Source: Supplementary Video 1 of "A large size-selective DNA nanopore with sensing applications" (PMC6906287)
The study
The authors build a pore from folded DNA and use fluorescence microscopy to study how it interacts with lipid vesicles and whether molecules pass through it. There are no cells; the vesicles are synthetic liposomes (mostly DOPC, extruded at 200 nm), loaded with fluorescent dye and tethered to a passivated glass surface by biotin and neutravidin.

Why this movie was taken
It is a methods movie. Single liposomes were imaged by TIRF microscopy for over 8 h, and a tracking script meant to compensate for stage drift was applied, so that each liposome's signal could be read over time. Bright spots are liposomes; which dye channel is shown is not stated. Left: full field of view, drift-corrected, placed in a larger empty frame. Middle: zoom, corrected. Right: zoom, un-corrected. Axes are in pixels (about 0.16 µm each, from the stated field size). The red circle in both zooms is not explained. No clock is printed, and the time between movie frames is not stated.

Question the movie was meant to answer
How do the positions of the liposome spots behave over the recording with and without the software correction?

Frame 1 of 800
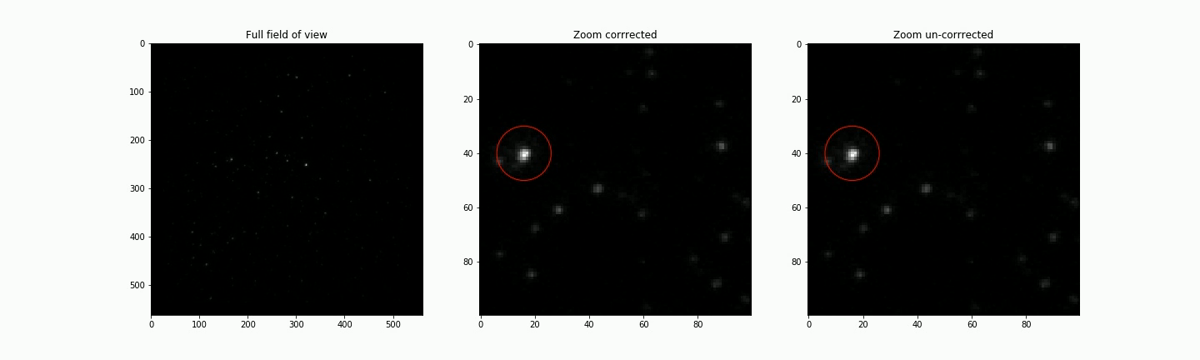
Each spot is probably one liposome, a DOPC bilayer shell about 200 nm across enclosing fluorescent dye and held to passivated glass by biotin-neutravidin links. An intact bilayer keeps hydrophilic dye inside, so in the wider study a DNA origami pore that spans the membrane should reveal itself as a change in a liposome's signal as molecules cross. TIRF excites only the thin layer next to the glass, which favours tethered liposomes over dye in the bulk solution. Passage can take hours, so each trace is meaningful only if the same liposome is measured throughout; this movie tests whether software can hold it in place while the stage drifts.

At the start, the liposomes are sparse and mostly well separated, and they occupy matching positions in the corrected and un-corrected zooms, so no drift has yet accumulated between them. They appear several pixels wide, roughly 0.7 µm, because diffraction blurs them beyond their true size. Their brightness varies widely, probably reflecting differences in volume and dye load. The circled liposome is far brighter than its neighbours and could be a large vesicle or an unresolved cluster; faint neighbours lie close to it. A single frame cannot show whether any liposome carries a pore or is leaking.

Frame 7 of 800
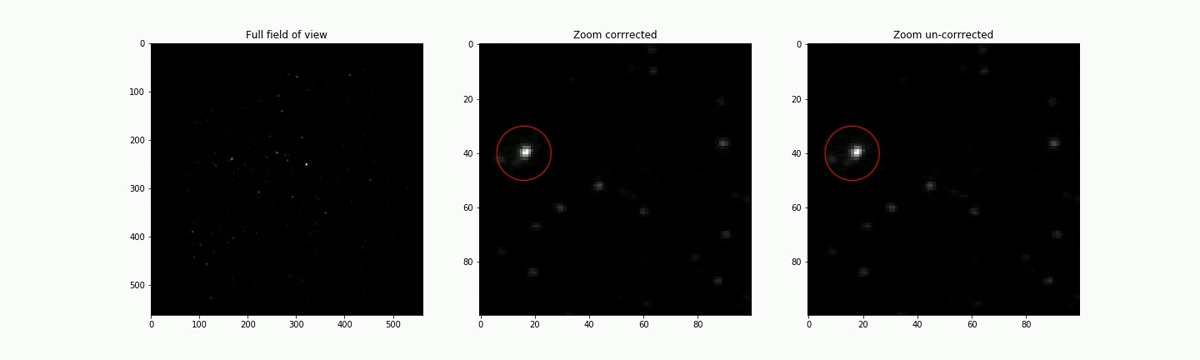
The liposomes stay anchored to the glass while the whole sample shifts under the objective. In the un-corrected zoom, the circled liposome and its neighbours move together by about 0.3 µm, keeping their spacing. Liposomes diffusing or slipping on their tethers would move independently, so this shared step points to stage drift and suggests that the biotin-neutravidin links are holding. Most of the sideways shift comes in the first two frames, and little follows.

The correction removes much of the sideways shift, but the corrected liposomes still sit about 0.14 µm higher than at the start, so compensation is only partial so far. This residue is small compared with the circle, and the bright liposome stays well inside it in both views.

One dim liposome above the central group loses its signal completely by the end of the interval, in both zooms, and another near the upper edge of the full view drops almost as far. Most others fade by only about a tenth to a quarter, so these two losses belong to the individual vesicles and not to a shared focus or display change. Rupture, detachment, leakage or bleaching could each cause them, and nothing here shows a pore.

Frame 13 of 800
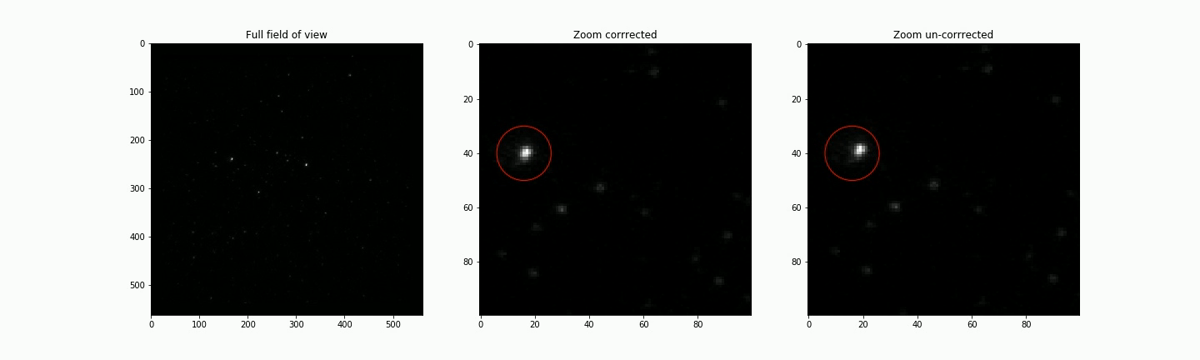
A burst of signal loss passes through the liposome population here. The bright liposome on the far side of the zoomed field from the circle weakens and then vanishes by about frame 11, in both zooms, so the tracking did not simply lose it. The faint neighbour at the rim of the circle and one beside the central group also go dark by about frame 9, and several well-separated liposomes elsewhere in the full view disappear within the same few frames.

Most survivors dim abruptly between frames 7 and 9, some by about half and others by only a sixth to a quarter. A display rescaling would weaken all of them by the same fraction, so it cannot explain this alone. The membranes may have ruptured or leaked their dye, the vesicles may have detached, or their dye may have bleached. The near-simultaneous timing hints at a common disturbance, but this signal cannot tell these apart or implicate a pore.

The remaining liposomes hold their spacing and drift together by roughly 0.2 µm sideways and 0.13 µm up in the un-corrected view. In the corrected view they jitter by less than 0.1 µm and keep most of the earlier upward residue.

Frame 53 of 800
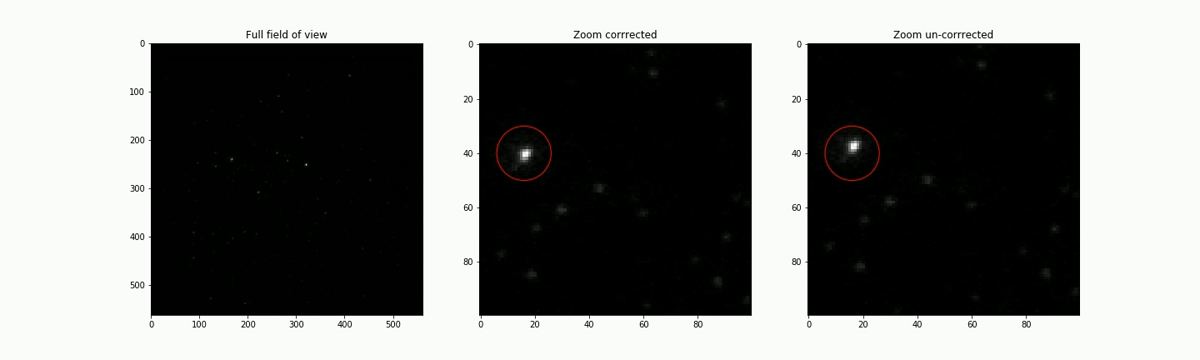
The tethered liposomes stay fixed relative to one another while the stage carries them about, and sideways the motion now looks like wandering rather than steady drift. In the un-corrected zoom, the circled liposome and its neighbours climb together by about 0.2 µm, mostly in the first half of the interval, then level off. Sideways, they shift back and forth by 0.16 µm or more and end about 0.35 µm back toward their starting position. In the corrected zoom, the same liposomes stay within about 0.16 µm, so the software is following both the slow climb and the reversals.

The burst of losses has stopped. None of the liposomes that went dark has come back, including the neighbour at the rim of the circle; the signal beside the circled liposome is the halo of its own blurred image. The survivors flicker around the lower level they reached in the burst, so no sustained leakage follows it. A permanent loss fits rupture, detachment, emptying or bleaching better than a passing change of focus.

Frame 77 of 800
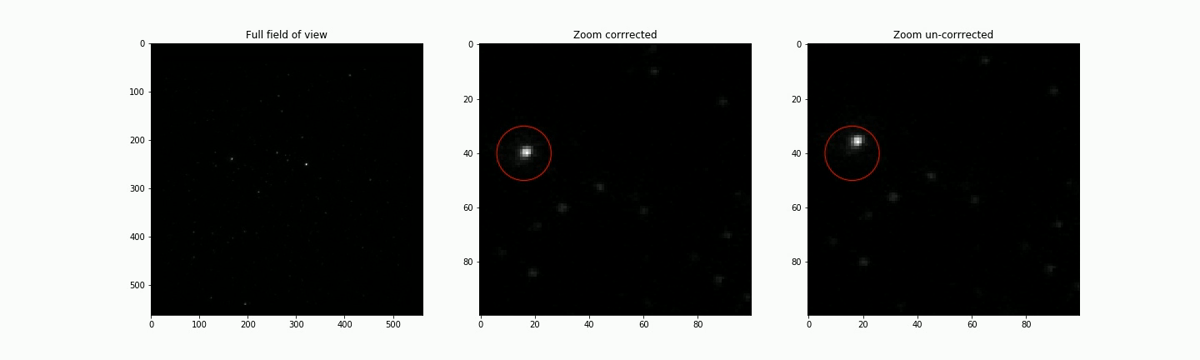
The liposomes keep their anchorage while the slow climb of the stage, which had levelled off, resumes. In the un-corrected zoom, the circled liposome and its dimmer neighbours rise together by about two pixels (0.3 µm) in small steps and end about one pixel further sideways, with their spacing unchanged. In the corrected zoom, the same liposomes move by only about half to one pixel, so the software removes most of this shift but not all of it.

The bright liposome now lies about four to five pixels above the circle's centre in the un-corrected view, roughly the width of its blurred image. A small measurement window fixed in place would therefore start to lose its light, and drift could be mistaken for dye efflux.

No liposome is clearly lost. The faintest ones dim and recover between frames, so their weaker look at the end is not evidence of leakage or pore activity.

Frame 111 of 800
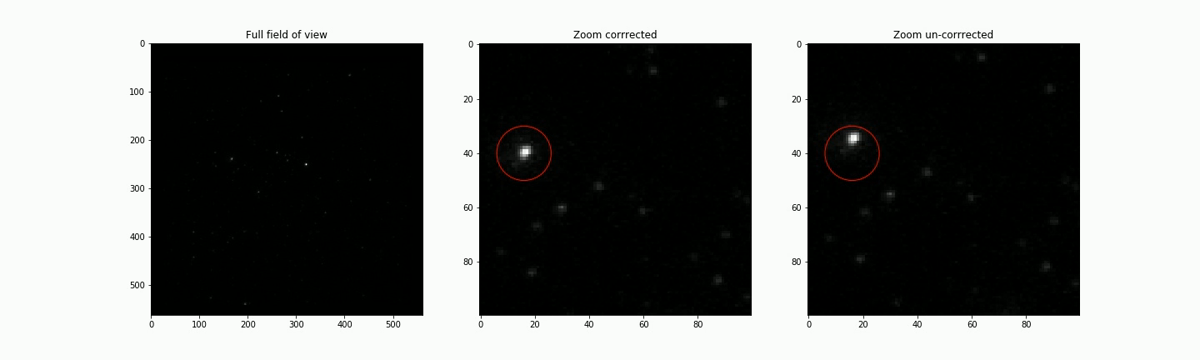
The liposomes remain held in place on the glass while the sample drifts only slightly further. In the un-corrected zoom, the circled liposome and its neighbours climb together by nearly 0.2 µm and move sideways by about 0.2-0.3 µm, reversing the sideways offset of the last interval. Most of the sideways move comes in one short step midway, whereas the climb is gradual. The upward offset therefore keeps accumulating, to about 0.95 µm for the circled liposome, while the sideways offset largely cancels. In the corrected zoom, the same liposomes stay within about 0.1-0.17 µm, so the software follows the slow climb and most of the step.

No liposome is clearly lost. Several faint ones, including one below the central pair, look clearer than at the start of the interval. Leaked dye would not be expected to return, so their earlier flicker more probably reflects noise, focus or display scaling than efflux through pores.

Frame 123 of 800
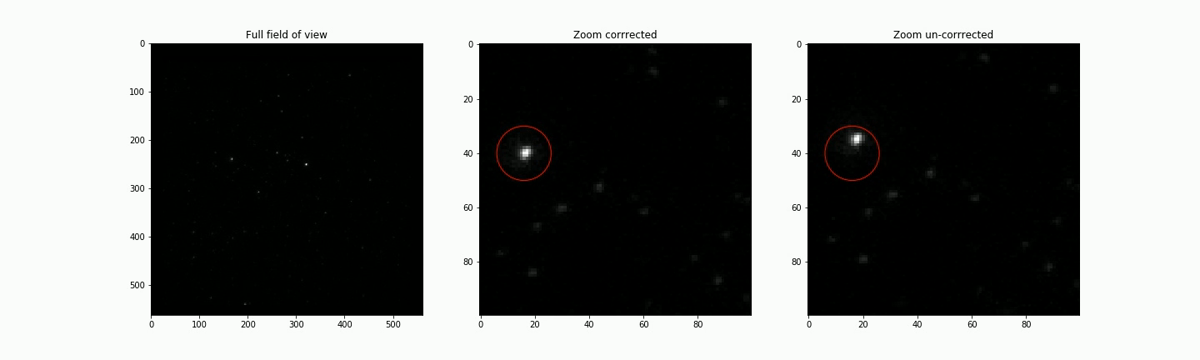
The liposomes stay anchored, and the stage's slow climb pauses again. In the un-corrected zoom, the circled liposome and its dimmer neighbours shift sideways together by roughly 0.2 µm, mostly in the second half of the interval, with almost no further vertical movement. The circled liposome therefore stays about 0.9 µm above the circle's centre, so drift along this axis comes in bouts separated by rests rather than at a constant rate. In the corrected zoom, the same liposomes hold to within about 0.06 µm, so the software follows this sideways move and keeps most of the earlier upward offset cancelled.

No liposome shows a clear loss of dye. The circled one stays bright, and its moderately dim neighbours persist. The faintest ones, including one near the lower edge of the un-corrected view, fade toward the background, but their signals are too close to noise to count as leakage or pore activity.

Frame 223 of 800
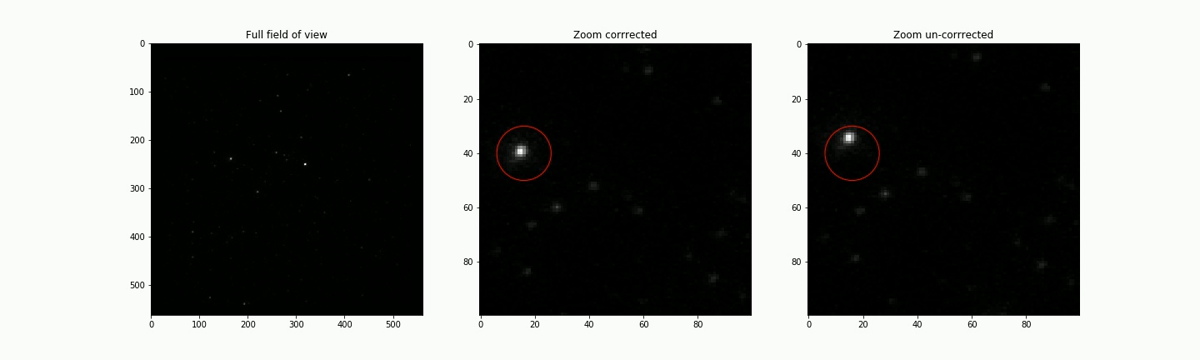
The liposomes remain fixed to the glass while the sample is jolted and then wanders sideways. In the un-corrected zoom, the circled liposome and its neighbours drop suddenly by about 0.3 µm around frames 131-135 and climb back over the next few tens of frames. Sideways they swing one way, then about 0.4 µm the other, and from about frame 187 return by roughly 0.6 µm, ending beyond their starting position. Their unchanged spacing again points to whole-sample motion rather than slipping tethers.

In the corrected zoom, the same liposomes move by less than half as much during the jolt and stay near their original height. Sideways they hold for most of the interval, but in its last part they follow the sample exactly and end about 0.3 µm off. The software applies no sideways shift at all there. Perhaps it cannot shift the image past its starting position on that side, which would explain this better than lag. The circled liposome still lies well inside its circle, so a window that large would keep most of its light.

No liposome clearly loses dye: the moderately dim ones persist, and the faintest continue to flicker near background.

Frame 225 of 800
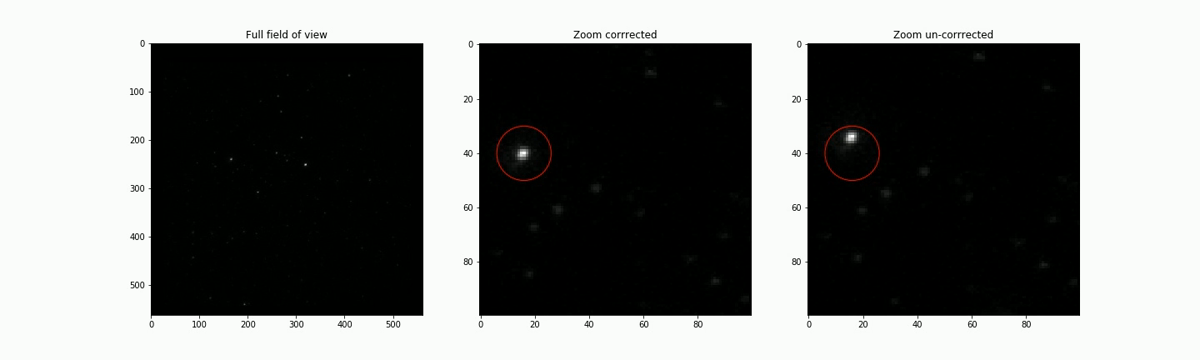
The liposomes stay fixed to the glass while the sample steps back sideways, undoing part of the recent drift. In the un-corrected zoom, the circled liposome and its neighbours return together by about 0.1 µm with almost no vertical change. In the corrected zoom, the same liposomes make the identical sideways return, so the software is still applying no sideways shift, although the step leaves them closer to where they started.

They also drop by about 0.15 µm in the corrected view only. The liposomes did not make this movement; the software's vertical shift has advanced by one fixed step of 0.16 µm. The step brings the circled liposome closer to its starting height, so it is a late, coarse update that repays a slow climb and not an error. The liposome now sits almost at the circle's centre in the corrected view, but still about 1 µm above it without correction.

Several faint liposomes dim slightly in both zooms. This is within their usual flicker and is not evidence of dye escaping.

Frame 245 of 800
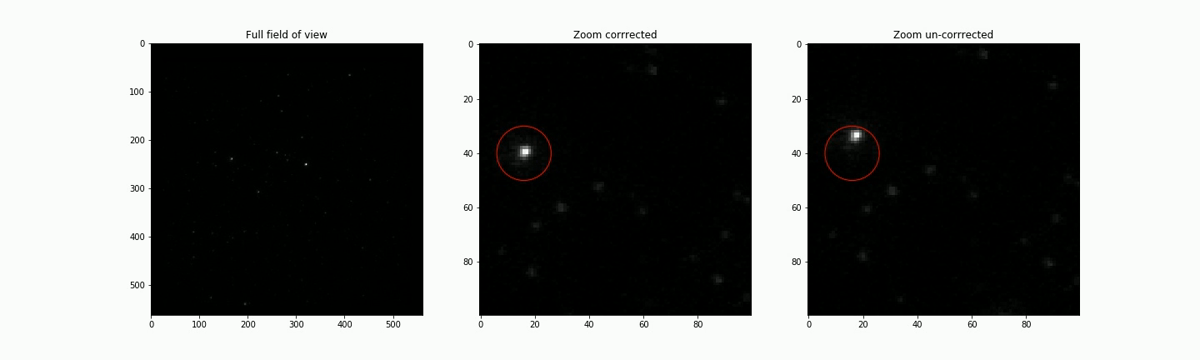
The liposomes stay tethered while slow drift carries the sample sideways and slightly upward. In the un-corrected zoom, the circled liposome and its neighbours shift together by about 0.3 µm sideways, covering roughly half the distance in the last third, and they climb by about 0.12 µm. In the corrected zoom, the same liposomes still move about 0.13 µm sideways and rise by almost the full 0.11 µm. The software shifts the image only in steps of 0.16 µm: one sideways step cancels about half the drift, whereas this climb is too small to have triggered one.

The un-corrected liposome now lies about 1.1 µm above the circle's centre, and its blurred image reaches the rim. A fixed window of that size would lose light with further climb, imitating efflux.

The dim liposomes flicker from frame to frame in both zooms, some brightening for a few frames and falling back. Escaped dye would not return, so this is noise or sampling, and none clearly loses its dye.

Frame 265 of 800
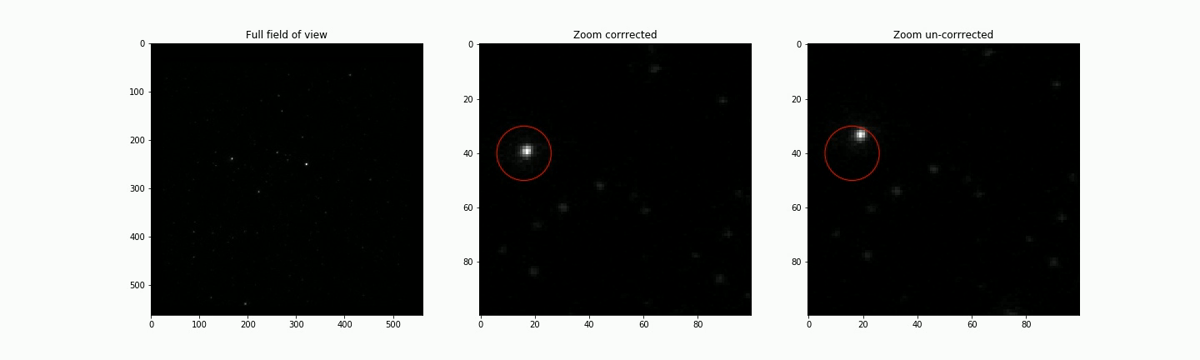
The liposomes remain anchored while the stage keeps creeping sideways, now with almost no further climb. In the un-corrected zoom, the circled liposome and its neighbours shift together by about 0.3 µm, in small steps spread over the interval and in the same direction as the previous one. The circled liposome stays a little over 1.1 µm above the circle's centre, with its blurred image against the rim. In the corrected zoom, the same liposomes creep sideways by about 0.1 µm, are pulled back in one step midway, then creep again, ending about 0.1 µm on. The software therefore cancels most of this slow movement, and the sawtooth is what a correction applied in fixed 0.16 µm steps leaves behind.

No liposome clearly loses dye. Several dim ones look slightly weaker at the end, but they flicker by about as much between neighbouring frames, so this is no evidence of leakage through pores.

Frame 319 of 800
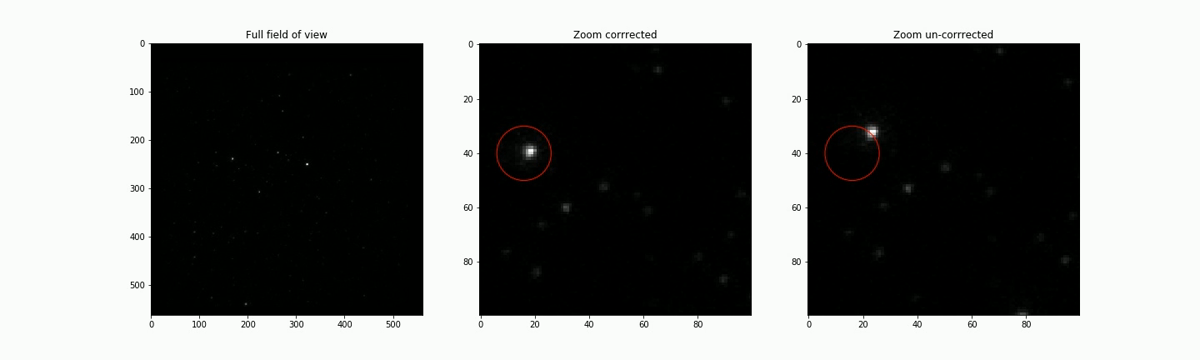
The liposomes stay tethered while the sample's sideways creep speeds up, carrying the bright one across the edge of its circle in the un-corrected zoom. It and its neighbours shift together by about 0.7 µm, barely moving at first and covering about three quarters of that distance in the last third, while they climb about 0.15 µm. Its centre now lies just beyond the rim, 1.7 µm from the circle's centre. A fixed window of this size would lose roughly half its light through drift alone, which would look like dye efflux.

The same drift carries another bright liposome onto the lower edge of the un-corrected view. The full view shows it at a fixed place throughout, so this is no new binding.

In the corrected zoom, the liposomes slip only about 0.2 µm sideways, mostly near the end, and the bright one stays well inside the circle. They also hop about 0.15 µm vertically when the sample does not, so the software adds that movement.

No liposome clearly loses dye. One of the central pair brightens late in the interval in both zooms while the other does not. A shared focus change fits this poorly, and its cause is unclear.

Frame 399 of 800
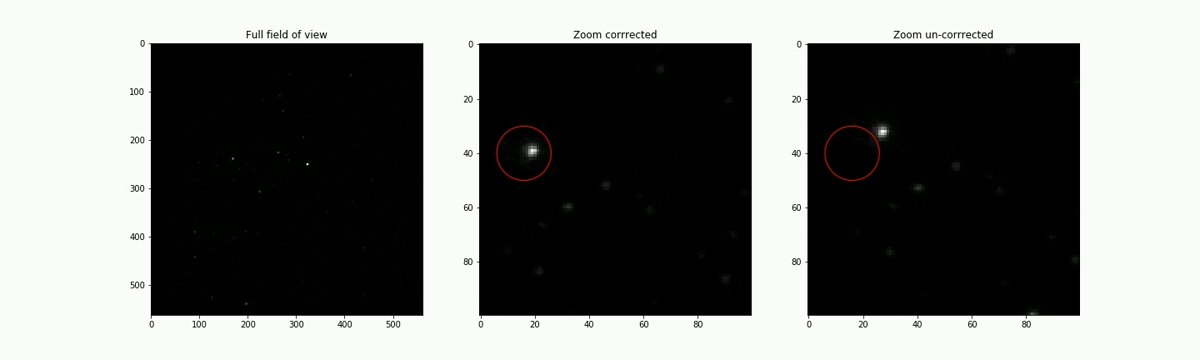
The liposomes stay tethered while the stage carries them further in the same sideways direction, now with almost no climb. In the un-corrected zoom, the bright liposome and its neighbours shift together by nearly four pixels (0.6 µm), creeping over most of the interval and covering about 40% of that distance in the final sixth. The bright liposome ends about 14 pixels (2.2 µm) from the circle's centre, so nearly all its light falls outside. A fixed window of this size would now read it as almost empty, although it still shines strongly.

In the corrected zoom, the same liposomes slip about a pixel midway, return, then slip again with the last fast movement. This back-and-forth suits an offset updated in coarse steps, probably close to whole pixels, better than simple lag.

Many dim liposomes look slightly weaker at the end, but the moderately bright ones persist. A shared change this small, within earlier flicker, does not indicate dye escaping through pores.

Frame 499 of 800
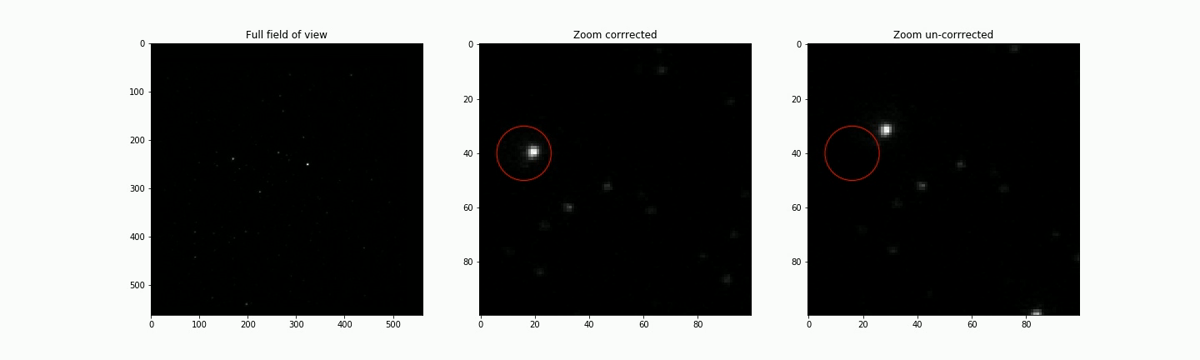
The liposomes stay anchored while the stage's sideways creep pauses and then resumes. In the un-corrected zoom, the bright liposome and its neighbours hold or slip back slightly until about frame 463, then advance about 0.25 µm, most of it by about frame 479; the net move is about 0.2 µm. They dip slightly, rise by about 0.25 µm around midway, then settle partly back. The bright liposome ends about 2.4 µm from the circle's centre.

The rise brings more of the bright liposome at the lower edge into the un-corrected view. The full view shows it in place with little change, so it is a tethered vesicle, and a fixed window there could mistake it for new binding.

In the corrected zoom, the liposomes jitter within about 0.15 µm and finish almost where they began, but the bright one stays about 0.5 µm off-centre. The software follows this slow creep without recovering its earlier errors.

Most faint liposomes only flicker. One almost directly below the circle averages about a fifth weaker than in the previous interval, in both zooms; it recovers briefly and weakens again, so whether it is losing dye is still uncertain.

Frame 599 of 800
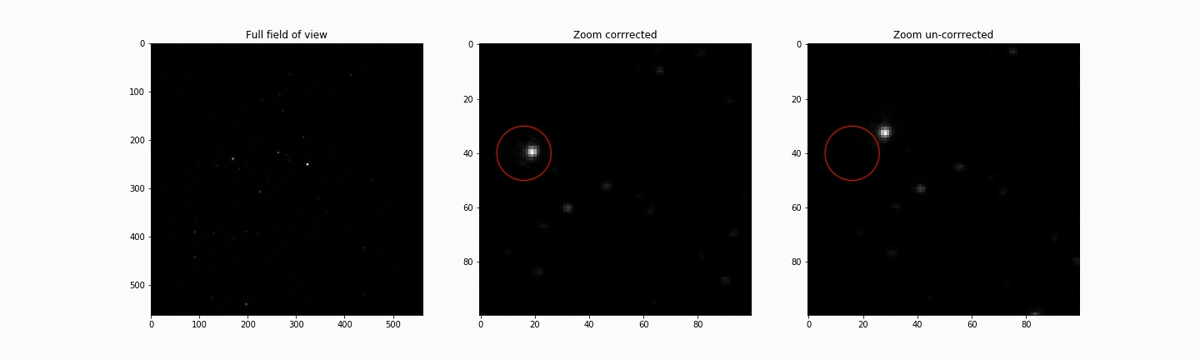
The liposomes stay tethered while the stage's long sideways creep ends and the sample settles slowly downward, reversing a little of its earlier climb. In the un-corrected zoom, the bright liposome and its neighbours first swing about 0.2 µm further sideways, then return by about frame 541 and hold; they sink together by about 0.16 µm, mostly in the last third. The bright liposome ends about 2.3 µm from the circle's centre, so the earlier drift remains.

This small descent almost removes the bright liposome at the lower edge of the un-corrected view. It persists in the full view, so it is being carried out of frame, where a fixed window could misread the loss as dye release.

In the corrected zoom, the same liposomes rise by up to 0.15 µm, then return, although the sample did not rise; they also flip sideways by a similar amount. The software adds this jitter through its fixed steps.

The liposome almost directly below the circle keeps weakening, by about another quarter, while the brighter of the central pair changes by less than a tenth. This uneven fade fits slow leakage or bleaching in that vesicle, but the movie cannot say which.

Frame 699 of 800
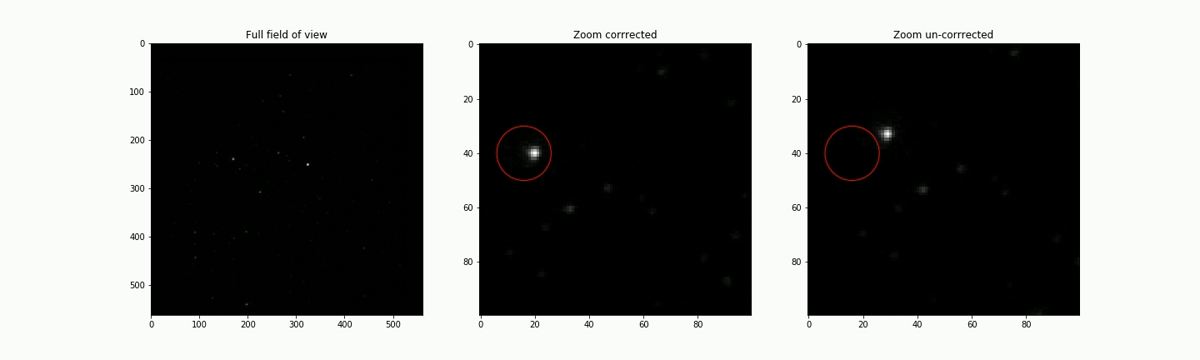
The liposomes stay tethered and nearly still, and the liposome at the lower edge confirms that its fading there is drift and not dye loss. In the un-corrected zoom, the bright liposome and its neighbours rise together by about 0.1 µm, return, then end slightly lower than they began; they also creep about 0.13 µm sideways, mostly in the first half. The edge liposome is clearest when the field rises and almost gone when it sinks, while the full view shows it persisting. Its membrane has probably kept its contents.

In the corrected zoom, the liposomes flip back and forth sideways by about 0.15 µm early on, because the software alternates between two of its fixed steps, and then mostly hold. Averaged over this jitter, most of the sideways creep is removed, but the small vertical movements pass through because they are smaller than one step.

The liposome almost directly below the circle fades by about another fifth, in both zooms, while the brighter of the central pair stays level. One vesicle is therefore losing signal on its own schedule, by leakage or bleaching.

